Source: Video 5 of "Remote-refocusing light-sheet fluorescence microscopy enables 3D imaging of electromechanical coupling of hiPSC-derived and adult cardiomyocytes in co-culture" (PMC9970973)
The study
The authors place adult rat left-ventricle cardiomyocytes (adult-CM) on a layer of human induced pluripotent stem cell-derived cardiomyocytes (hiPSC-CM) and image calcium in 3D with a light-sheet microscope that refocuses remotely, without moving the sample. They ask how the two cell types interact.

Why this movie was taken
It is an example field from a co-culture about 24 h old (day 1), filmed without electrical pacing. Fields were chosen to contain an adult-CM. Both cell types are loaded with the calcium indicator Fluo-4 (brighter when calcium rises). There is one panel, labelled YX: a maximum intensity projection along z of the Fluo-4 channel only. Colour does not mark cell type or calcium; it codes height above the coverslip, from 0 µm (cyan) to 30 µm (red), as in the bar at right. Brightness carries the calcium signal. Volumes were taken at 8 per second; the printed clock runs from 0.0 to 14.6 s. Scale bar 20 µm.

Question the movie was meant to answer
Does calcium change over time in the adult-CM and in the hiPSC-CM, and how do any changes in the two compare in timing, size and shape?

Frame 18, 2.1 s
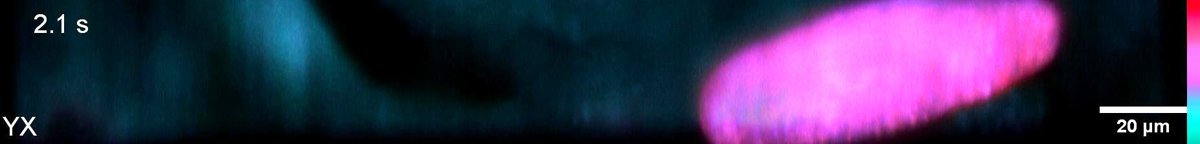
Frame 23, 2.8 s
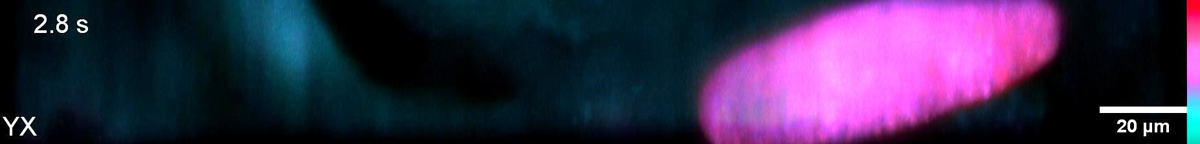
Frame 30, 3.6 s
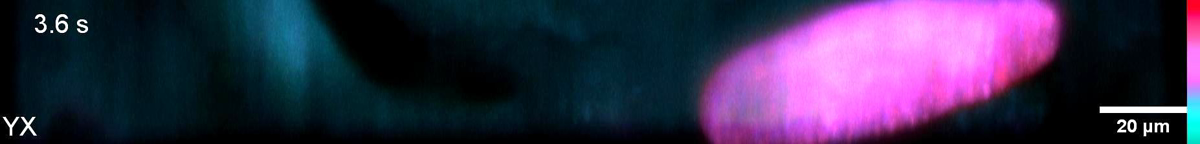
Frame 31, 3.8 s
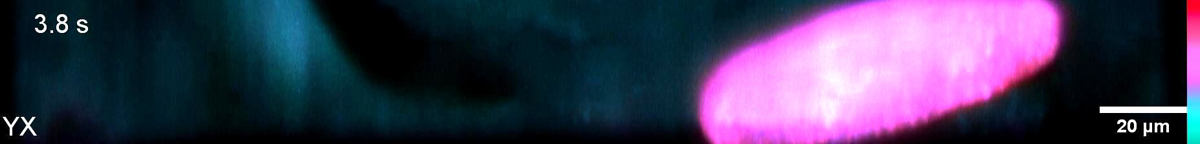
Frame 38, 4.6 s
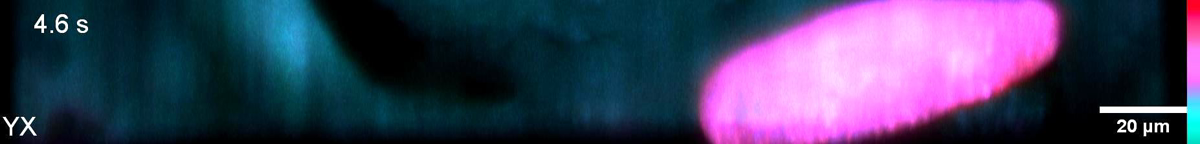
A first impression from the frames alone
The unpaced adult-CM makes small releases at both ends together, with a silent sheet. Seen: at 2.1, 6.0, 8.0, 12.0 and 14.0 s Fluo-4 steps up within one volume at the gap-facing end and, usually more weakly, at the far end. The middle shows no matching step, and the hiPSC-CM do not rise before or after. Established: a cardiac calcium wave at roughly 100 µm/s could not link ends 70-80 µm apart in 0.12 s, and a normal action potential should release calcium in the middle too. Established: an external electric field polarises a cell most strongly at its ends. Inference: a weak field that leaves the threshold for a full beat unmet, or a partial depolarisation meeting two excitable ends, fits better than a wave or two independent spark sites. A small whole-cell release that shows only at the thin, less saturated ends is the main rival.

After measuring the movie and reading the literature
End-only calcium puffs keep a two-second clock
In one heart cell filmed as unstimulated, five small calcium releases at the cell's ends, nearly absent from its middle, fell exactly on a two-second clock that matches the laboratory's electrical pacing rate, which suggests, but does not prove, that pacing pulses were reaching the cell.

The tests that would settle the cause could not be run: no stimulator record, voltage image or rotated cell is available, and the events did not appear in any of three other fields. What follows concerns one cell and five events.

The first reader saw an unpaced adult heart cell brighten at both ends while its middle and the stem-cell layer stayed quiet. The pixels largely agree. In the unsaturated green channel the gap-facing end steps up 11-27% in one volume, five times. In Video 4, the same recording with almost no saturation, a step detector on that end finds those five events and no others outside beats. The far end responds on average beyond any of 20,000 random draws, but only two of five events stand out singly. The sheet does not respond. The middle is flat in one cut and rises 1.3% in the other, more than chance, so it is nearly rather than wholly silent. Relative to local beats the events are 0.18 and 0.09 at the ends and 0.03 in the middle.

What the first reader missed is the clock. Video 5 has one frame fewer. In Video 4 the events lie at volumes 18, 50, 66, 98 and 114, that is, 4, 2, 4 and 2 seconds apart to one volume. The two missing ticks fall at the peaks of beats, and the beats are off the clock. Random timing fits any period that well in about 1 of 10,000 sets. Two seconds is the laboratory's pacing period, and the electrodes, optics and choice of cells put the field roughly along this cell, which should polarise its ends most (established).

The best reading is that stimulator pulses reached this cell in a run labelled unpaced, enough for local release but not a beat. This is inferred. Against it: the label, a stated pacing strength that should capture, a silent sheet, no repeat in three of three other fields (two fully sensitive, one partly), and release at both ends where a monophasic pulse would depolarise one. An intrinsic oscillator in this cell, perhaps timed by its beats, is the main rival; the lags after the two beats differ by only two volumes.

The paper neither describes nor plots the events; its trace comes from the quiet part of the cell. The beats shared with the sheet are off the clock, so coupling is not overturned; only the word unpaced is in doubt for this file. The nearest paper opened, from the same laboratory, shows calcium rising 2 ms earlier at the ends of paced cells. What remains new is small end-restricted release without a beat. The decisive check is the recorded stimulator signal for this file.

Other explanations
(1) Intrinsic local oscillator or two spark/wave sites in this cell, about 0.18. For: one cell only, absent in 3 of 3 other fields; lags after the two beats are similar (20 and 36, then 22 and 38 volumes from onset), so beat-locked release would look alike. Against: the absolute clock fits 5 of 5 to one volume; with beat-locked lags jittering by an assumed 2 volumes this happens in 0.055% of draws; ends about 57 µm apart rise in the same volume with no travelling front. A delay shorter than 0.125 s was not resolvable.
(2) Small whole-cell release seen best at the ends, about 0.05. For: middle +1.3% in the YX cut, p 0.002. Against: -0.6% in the YZ cut; middle/beat ratio 0.03 against 0.18 and 0.09 at the ends in near-unsaturated data. A strongly graded release is still possible; the +1.3% may also be scattered light or diffusion (untested).
(3) Display, illumination or frame artefact, about 0.02. Against: sheet unchanged, two renderings agree, signals decay over several volumes. The red channel follows its normal slope with green at the near end (0.23-0.28 against 0.26). Frame 80 of Video 4 is a separate whole-field glitch.
(4) Drive from the hiPSC sheet, about 0.03: no sheet rise at any of five events; unseen electrical input not excluded.
(5) Another 2 s disturbance of the rig: not excluded, but nothing at that period in 3 other fields.

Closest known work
PMC9971815 (opened by passages), nearest: same laboratory, single adult ventricular cells field-paced at 0.5 Hz, 2 ms; calcium reaches half-maximum about 2 ms earlier at the ends. Same: ends lead under a field. Differs: full captured transients, no end-only release; the authors suggest contraction anisotropy. Left as new: end-restricted small releases without a beat, on a 2 s clock, in one cell.
PMC5974370 (opened by passages): adult ventricular cells, Fluo-4/5N, calcium-activation thresholds for 200 ns to ms shocks, distorted transients near threshold with ns shocks; no end-only release in the passages read.
PMC9665944 (opened by passages): rat ventricular cells under electroporating pulses; states that for ms pulses the largest potential change is at the ends near the electrodes; far stronger fields.
PMC8588460 (search opening only, not opened): H9c2 calcium uptake at poles facing electrodes after electroporation.

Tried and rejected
Whole-cell release hidden by saturation: largely rejected with Video 4, with a small +1.3% middle rise left in one cut. Time order of the ends by depth rows: same volume, no clear edge, so sub-volume delay unresolved, although the scan edge is visible in the first full beat. Edge tracking for contraction uninformative because edge position shifts with brightness. Irregular spacing in Video 5 (31, 16, 32, 16) came from one missing frame. Search for 2 s locking in Videos 6, 8, 10: none; weak test for the left cell of Video 10. Ten literature searches found no direct report; coverage is open-access only.

